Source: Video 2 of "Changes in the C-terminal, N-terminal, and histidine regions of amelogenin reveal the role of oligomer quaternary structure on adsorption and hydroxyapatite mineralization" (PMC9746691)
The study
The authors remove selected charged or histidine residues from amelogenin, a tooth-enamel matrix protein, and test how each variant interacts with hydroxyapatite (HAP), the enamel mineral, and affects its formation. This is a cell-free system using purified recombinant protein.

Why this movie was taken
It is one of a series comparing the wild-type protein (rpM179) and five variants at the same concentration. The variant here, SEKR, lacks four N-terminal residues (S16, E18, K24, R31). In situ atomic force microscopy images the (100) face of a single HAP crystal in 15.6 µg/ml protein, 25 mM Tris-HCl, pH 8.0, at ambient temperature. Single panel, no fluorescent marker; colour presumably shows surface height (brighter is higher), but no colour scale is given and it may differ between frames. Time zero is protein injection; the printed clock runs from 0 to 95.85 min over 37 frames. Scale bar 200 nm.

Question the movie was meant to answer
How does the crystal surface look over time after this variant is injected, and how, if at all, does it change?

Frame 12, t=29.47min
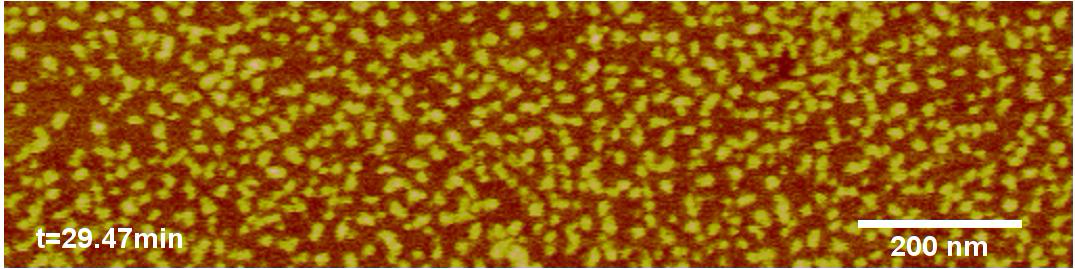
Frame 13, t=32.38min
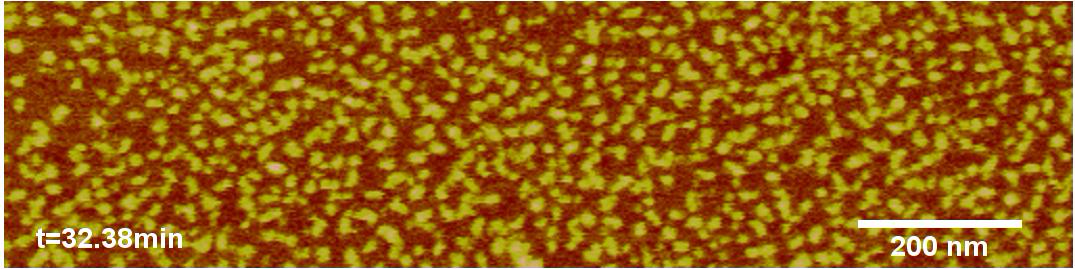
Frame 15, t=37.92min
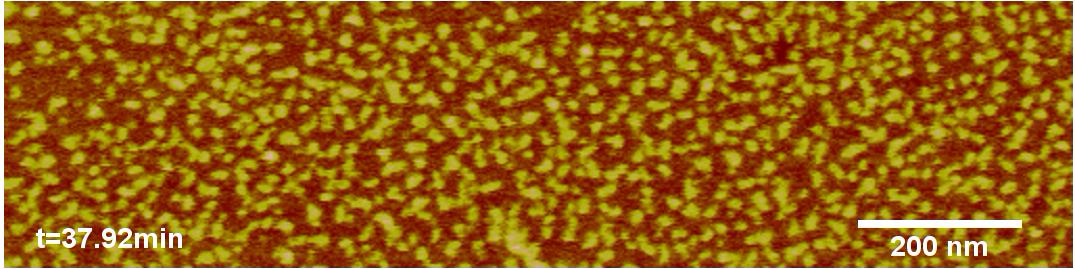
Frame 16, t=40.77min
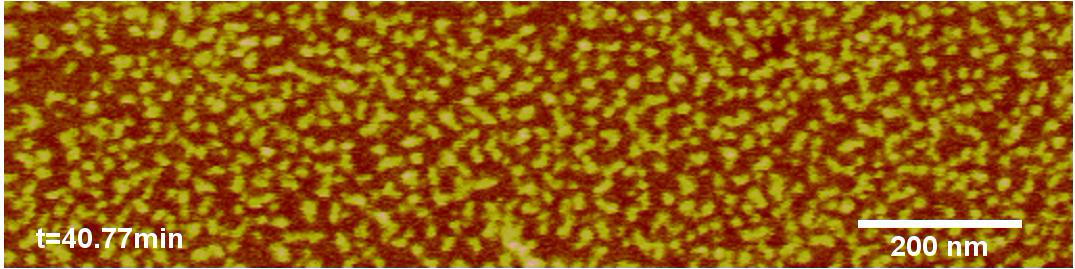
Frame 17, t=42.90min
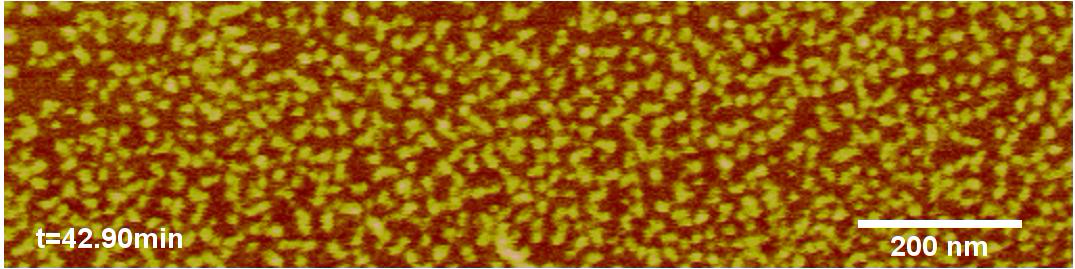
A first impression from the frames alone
A horseshoe of SEKR oligomers appears to persist for about an hour. An arch about 30 nm wide, enclosing a small bare hollow, is visible by about 29-32 min. A similar C shape sits at nearly the same offset from the tall particle on the pit's opposite rim at 42.90, 47.92, 56.75, 80.57 and 83.03 min, and probably to the end. The notes stress contacts that break within one or two scans, and name only one long-lived ring. If this is the same assembly, curved arrangements may be a favoured, more stable class, or the mineral beneath may hold them. Identity is less certain between 60 and 78 min because the outline blurs.

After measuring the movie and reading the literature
A protein horseshoe lasts no longer than its surroundings
A horseshoe of protein particles on tooth mineral really does last about an hour, but its pattern is kept no better than that of randomly chosen patches nearby, so its curved shape need not make it specially stable.

Amelogenin SEKR particles settle on a hydroxyapatite face. The question was whether one horseshoe of particles is specially stable, or held by the mineral.

What cannot be shown comes first. Scans about 2.5 min apart cannot tell a particle that stays from one replaced in place. The cause of persistence is untested, and this is one arch in one movie, chosen after being seen.

The horseshoe is real. After local drift correction, the same C-shaped cluster is followed from about frame 9-11 to frame 37, including the doubtful interval at 60-78 min. It was assembled stepwise from a bar and a separate blob already present. An arch detector finds it in 8 of 8 test frames, though 34-46 of 120 random sites also lie near some arch in each frame, so registration, not shape alone, carries the identity.

Its persistence is ordinary. Against frame 14, its correlation an hour later is 0.56, while 300 random patches have a median of 0.65 and wrong places 0.23. Forty-seven arch-like sites keep their pattern like 150 random sites (0.67 and 0.68). By outline it does better than most: only 10 of those 47 are detected as arches in all 8 frames, this one included. Arches are not clearly over-represented: 32 in frame 14, against 27-49 in random hard-core placement, with planted arches recovered.

Most particle positions stay occupied: 227 of 250 spots after 61 min, against 60-64% in a null with the same alignment freedom. My earlier chance level, 48%, was too lenient. A noisier version gave 99 of 120 against 64%. So the idea that contacts generally break within one or two scans does not describe this layer, but I do not claim that every particle is fixed.

Other movies limit the scope. Wild type shows a clear excess (97 of 120 against 136 of 348), SEKR at 125 ppm a weak one, and H8 and H2 none. Density, second layers and image quality differ, so variants should not be ranked.

The bare mineral under the site looks flat in frame 1 and in Figure S2B, which argues against visible relief as template; chemical patterning is untested.

The source reports clusters growing into a monolayer and plots coverage, but I found no arch or lifetime in Figures 2-4, S2 or S3. Myoglobin on silica reaches a coverage fitting random sequential adsorption, the nearest ordinary mechanism opened.

Verdict: observation confirmed, special stability not supported. Random deposition into a slowly changing layer is the best account, about 80%.

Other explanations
1. Curved assemblies are a favoured, more stable class. Against: patch persistence of 47 arch-like sites equals random; counts not clearly above chance. For: this arch is in the best 10 of 47 by shape. About 8%.
2. Mineral beneath templates it. Against: the site is flat in frame 1, mean 86.3, SD 5.9 v 86.0 and 5.3, and Figure S2B shows a mostly flat surface. The site is located only through the pit; chemical or sub-nanometre patterning is untested. About 8%.
3. One arch replaced by an unrelated one. Against: continuous registration, but the detector alone could be satisfied by chance. About 3%.
4. Tip artefact. Against: neighbours differ in shape and the arch is built stepwise; blur does affect the outline. About 1%.
5. A single amelogenin ring. Against: measured oligomer diameters are 8.6-12.7 nm (SEKR not measured); this object is about 25-30 nm and multi-particle.

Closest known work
Nearest opened: PMC9746691 (source): same movie, clusters and monolayer growth; differs in having no cluster lifetimes. Left as new: only the measured pattern persistence in this one movie.
PMC8124256 (myoglobin on silica, passages opened): an irreversibly bound fraction whose maximum coverage fits random sequential adsorption; different protein and surface, no tracking of shapes.
PMC4324961 (cytochrome c, high-speed AFM, passages opened): random landing to a monolayer, with early disappearance and a cooperative rise; different system and timescale.
PMC3184955 (amelogenin nanosphere structure, passages opened): 25-30 nm nanospheres, similar in size only.
PMC3440338 (transthyretin annular oligomers, abstract only): true rings in another system.
Tao 2015 and 2019, cited by the source, were not found in the open collection and not read.

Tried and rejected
A check failed (no cv2) and a check returned no output; rerun smaller in a check. Regional drift is unreliable before frame 4. A check showed a second arch below the pit, a different object. Spectrum-matched surrogates gave more arches than real frames (65 v 120 in frame 14; 191 v 237 in frame 37, at >=0.7), so they are an imperfect null. Hard-core placement brackets frame 14; in frame 37 the 7 px model gives 125 v 113 real, while the 9 px model stalled at 44% coverage (39) and is not a fair match. The earlier coverage-only chance level of 48% and the first other-movie figures (85, 65, 50%) were replaced by the aligned null. Two drift estimates agree within 1 px per step. H3 persistence was set aside as dominated by stepped mineral. SEKR at 125 ppm gains a second layer and starts on a terraced surface, so it is an imperfect repeat.

